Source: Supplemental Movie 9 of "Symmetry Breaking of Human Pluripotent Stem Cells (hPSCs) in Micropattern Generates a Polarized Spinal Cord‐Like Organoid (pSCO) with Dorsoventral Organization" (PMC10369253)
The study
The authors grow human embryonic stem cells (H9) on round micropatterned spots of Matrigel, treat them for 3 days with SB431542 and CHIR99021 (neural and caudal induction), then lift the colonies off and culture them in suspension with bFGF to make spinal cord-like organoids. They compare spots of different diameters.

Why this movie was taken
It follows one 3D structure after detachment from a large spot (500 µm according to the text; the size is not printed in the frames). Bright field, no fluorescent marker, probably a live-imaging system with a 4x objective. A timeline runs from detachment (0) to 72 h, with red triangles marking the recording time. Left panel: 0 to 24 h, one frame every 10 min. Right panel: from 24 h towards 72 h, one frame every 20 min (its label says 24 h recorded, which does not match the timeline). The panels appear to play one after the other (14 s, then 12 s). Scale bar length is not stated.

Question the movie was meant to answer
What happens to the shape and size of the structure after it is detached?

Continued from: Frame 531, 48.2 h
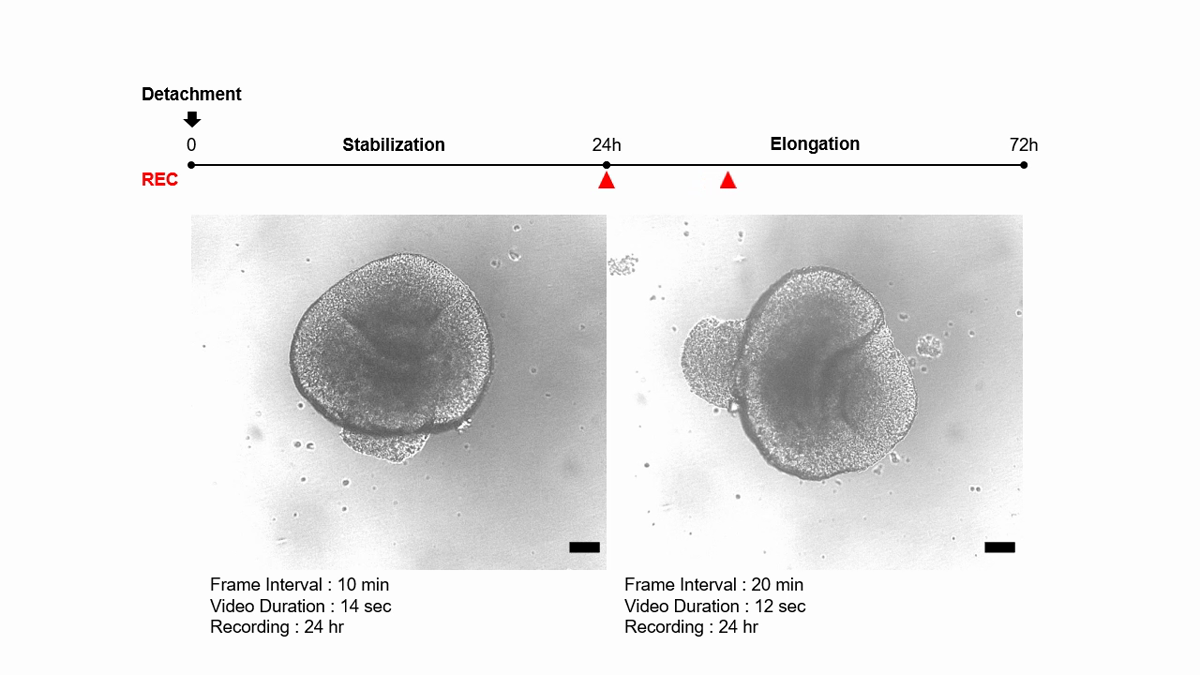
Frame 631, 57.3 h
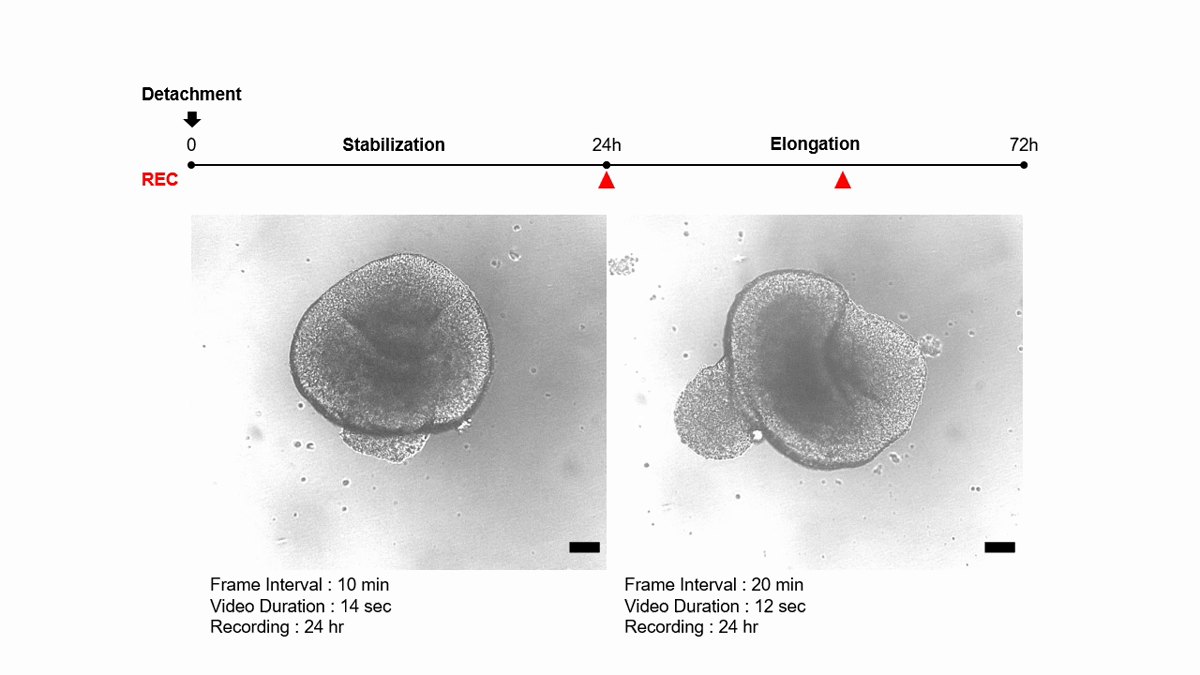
The organoid is pushing tissue outward at two roughly opposite sides, rather than lengthening as one tapered body. Between about 38 and 51 h on the movie's own timeline, the lobe rounds toward a ball joined by a slightly narrower neck, and the shoulder beyond the notch bulges further out. Rounding is what a cohesive cell mass under surface tension would do. Neither outgrowth has the main body's thick, dark rim, so both are probably thinner or less tightly folded; growth, or tissue unfolding from beneath the rim, could feed them.

Lobe tip to shoulder has lengthened by roughly a tenth, while the main body's extent across the lobe's axis changes by only a few per cent. The gain therefore comes mostly from the outgrowths.

The crease from the notch now runs more continuously inward beside a dense core, which fits a deepening fold. Lobe and notch turn anticlockwise together by nearly a tenth of a circle, so the body stays mechanically connected. This turning is probably passive; it slows in the last few hours, after the shoulder meets a stationary clump of cells, and that contact may be resisting it.

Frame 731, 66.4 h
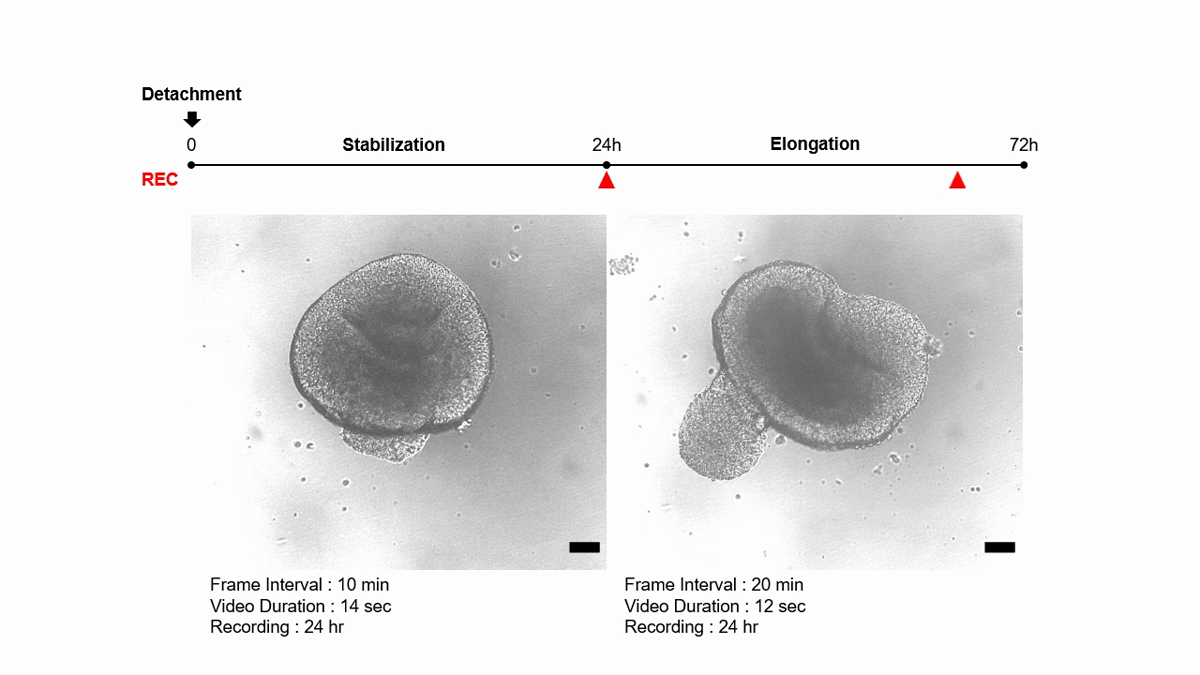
The organoid is lengthening mainly by extending its lobe on a more distinct stalk, rather than by stretching its main body. Between about 51 and 64 h on the movie's own timeline, the lobe projects roughly a quarter farther beyond the rim, so lobe tip to shoulder gains about 6% while the body's width across the lobe's axis barely changes. Surface tension probably keeps its cohesive end rounded, while proliferation or tissue still emerging from beneath the rim feeds it; bright field cannot separate these.

The body hardly turns until about 60 h, then resumes its slow anticlockwise turn. The lobe swings slightly farther around it than the notch does, so the junction may be flexible, although the difference is only a few degrees.

In the last two to three hours the shoulder swells and its border rounds, so the notch looks blunter without becoming shallower, and the crease beside the core fades. The fading could mean that the fold is opening, or that the accompanying turn has tilted it out of view. The structure is now asymmetric and two-part, but it has no single, tapered axis.

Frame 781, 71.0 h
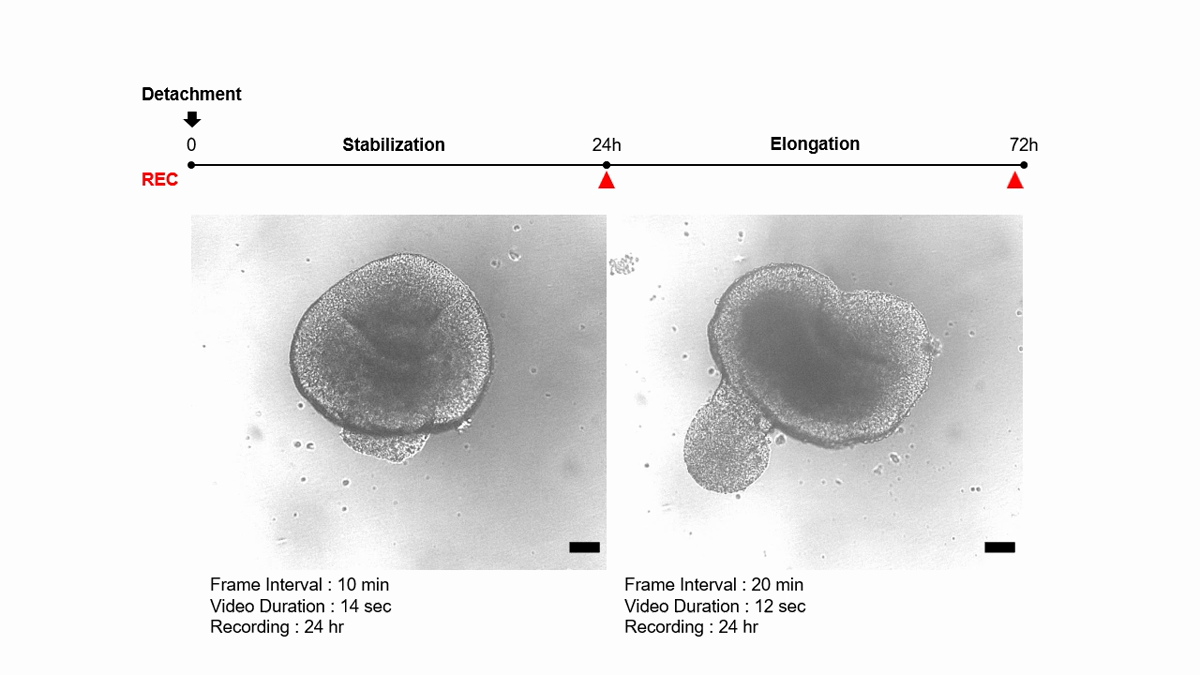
The organoid ends the recording as a broad, folded body with a stalked lobe, still extending locally rather than along one shared axis. Between about 64 and 69 h on the movie's own timeline, after which the last image is held, the lobe reaches slightly less than a tenth farther from the rim at nearly constant width, and its neck straightens and lengthens. It also swings slightly anticlockwise, so tip to shoulder hardly changes. Proliferation or continued emergence of tissue could feed the lobe, while surface tension probably keeps its tip round.

The shoulder bulges up beside the notch, which deepens and sharpens. The crease beneath stays blurred, however, so this cleft probably reflects two rounding masses meeting as much as a deepening fold.

Overall, the wide colony filled in its centre, then became asymmetric. Its main body ends bean-shaped, about 15% longer than the original disc but covering only about 6% more area, while the lobe accounts for most of the added area. Such a broad tissue may have failed to coordinate a single axis, but bright field cannot show whether the lobe and body differ in cell identity or polarity.

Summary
Released from its Matrigel spot, the caudal neural progenitor sheet holds together, presumably through cell-cell adhesion, and reshapes itself. Times are from the movie's own timeline. At 0 h the colony is a disc with dark fold lips around a paler centre. By about 15 h the centre darkens and fills in, probably by thickening, while the outer diameter barely changes. Actomyosin tension, cell rearrangement and proliferation could all contribute, and bright field cannot separate them.

By about 20.5 h a pale lobe emerges beyond the rim, probably from a layer beneath it, and remains attached across the change of recording. By about 34 h a crease reaches the margin and notches it, and a shoulder bulges beside the notch. By the end the lobe is a rounded outgrowth on a neck, and the core is broader and darker. The main body, with its shoulder, is bean-shaped and about 15% longer than the original disc, though turning and tilt affect this estimate.

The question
The movie answers this partly. For the first 24 h the structure stays nearly circular, its diameter within about 2% of the start, while its centre fills (0 and 10.7 h; labelled 0.0 and 16.4 h). It then becomes asymmetric, with a lobe (21.6 h; labelled 33.0 h), then a notch and shoulder (about 38 h; labelled 48.2 h). By the last image, lobe tip to shoulder spans roughly 1.4 times the original diameter, and body plus lobe cover about 30% more area, mostly lobe. Lobe and body point in different directions, so this is not single-axis elongation.

Volume remains unknown because thickness is unseen. Late times are uncertain: the second recording holds about 114 images, which at the printed 20 min is 38 h, neither the 24 h printed nor the 48 h drawn. The lobe is also larger when it starts than when the first ends, so time may be missing between them. One structure without smaller spots cannot show a size effect.

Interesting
1. The lobe lacks the body's thick, dark rim and rounds up on a neck. In another movie of this study (Movie 8), a 500 µm colony also folds as a dense, dark-rimmed mass over a thin, pale margin, one corner of which rounds into a similar ball. Fixed day-3 colonies of that width (Movie 7) carry T at the rim and base around a Sox2 centre. The lobe could therefore be a T-positive marginal layer separating from more adhesive neural tissue; elsewhere, tail-level neural progenitors adhere strongly and sort to the core of mixed aggregates (PMC7562945). It could also simply be a thinner layer of the same cells. The difference in appearance is clear, but identity is a guess. Live SOX2 and TBXT reporters, with TBX6 and cadherin staining, would test this.

2. Folds are present from the first image and persist, and one crease later meets the margin as the notch. Early folding may therefore set where the tissue divides into bulges. I am moderately sure of the continuity, less so of the cause. Photoconverting crease cells would trace them; blebbistatin at different times would test the need for myosin.

3. The core darkens, most strongly by the end. It could be stacked epithelium, a closed lumen with thick walls, or dying, poorly oxygenated cells. The darkening is clear, its cause is not. Optical sections with ZO-1, cleaved caspase-3 and a hypoxia probe would distinguish these.

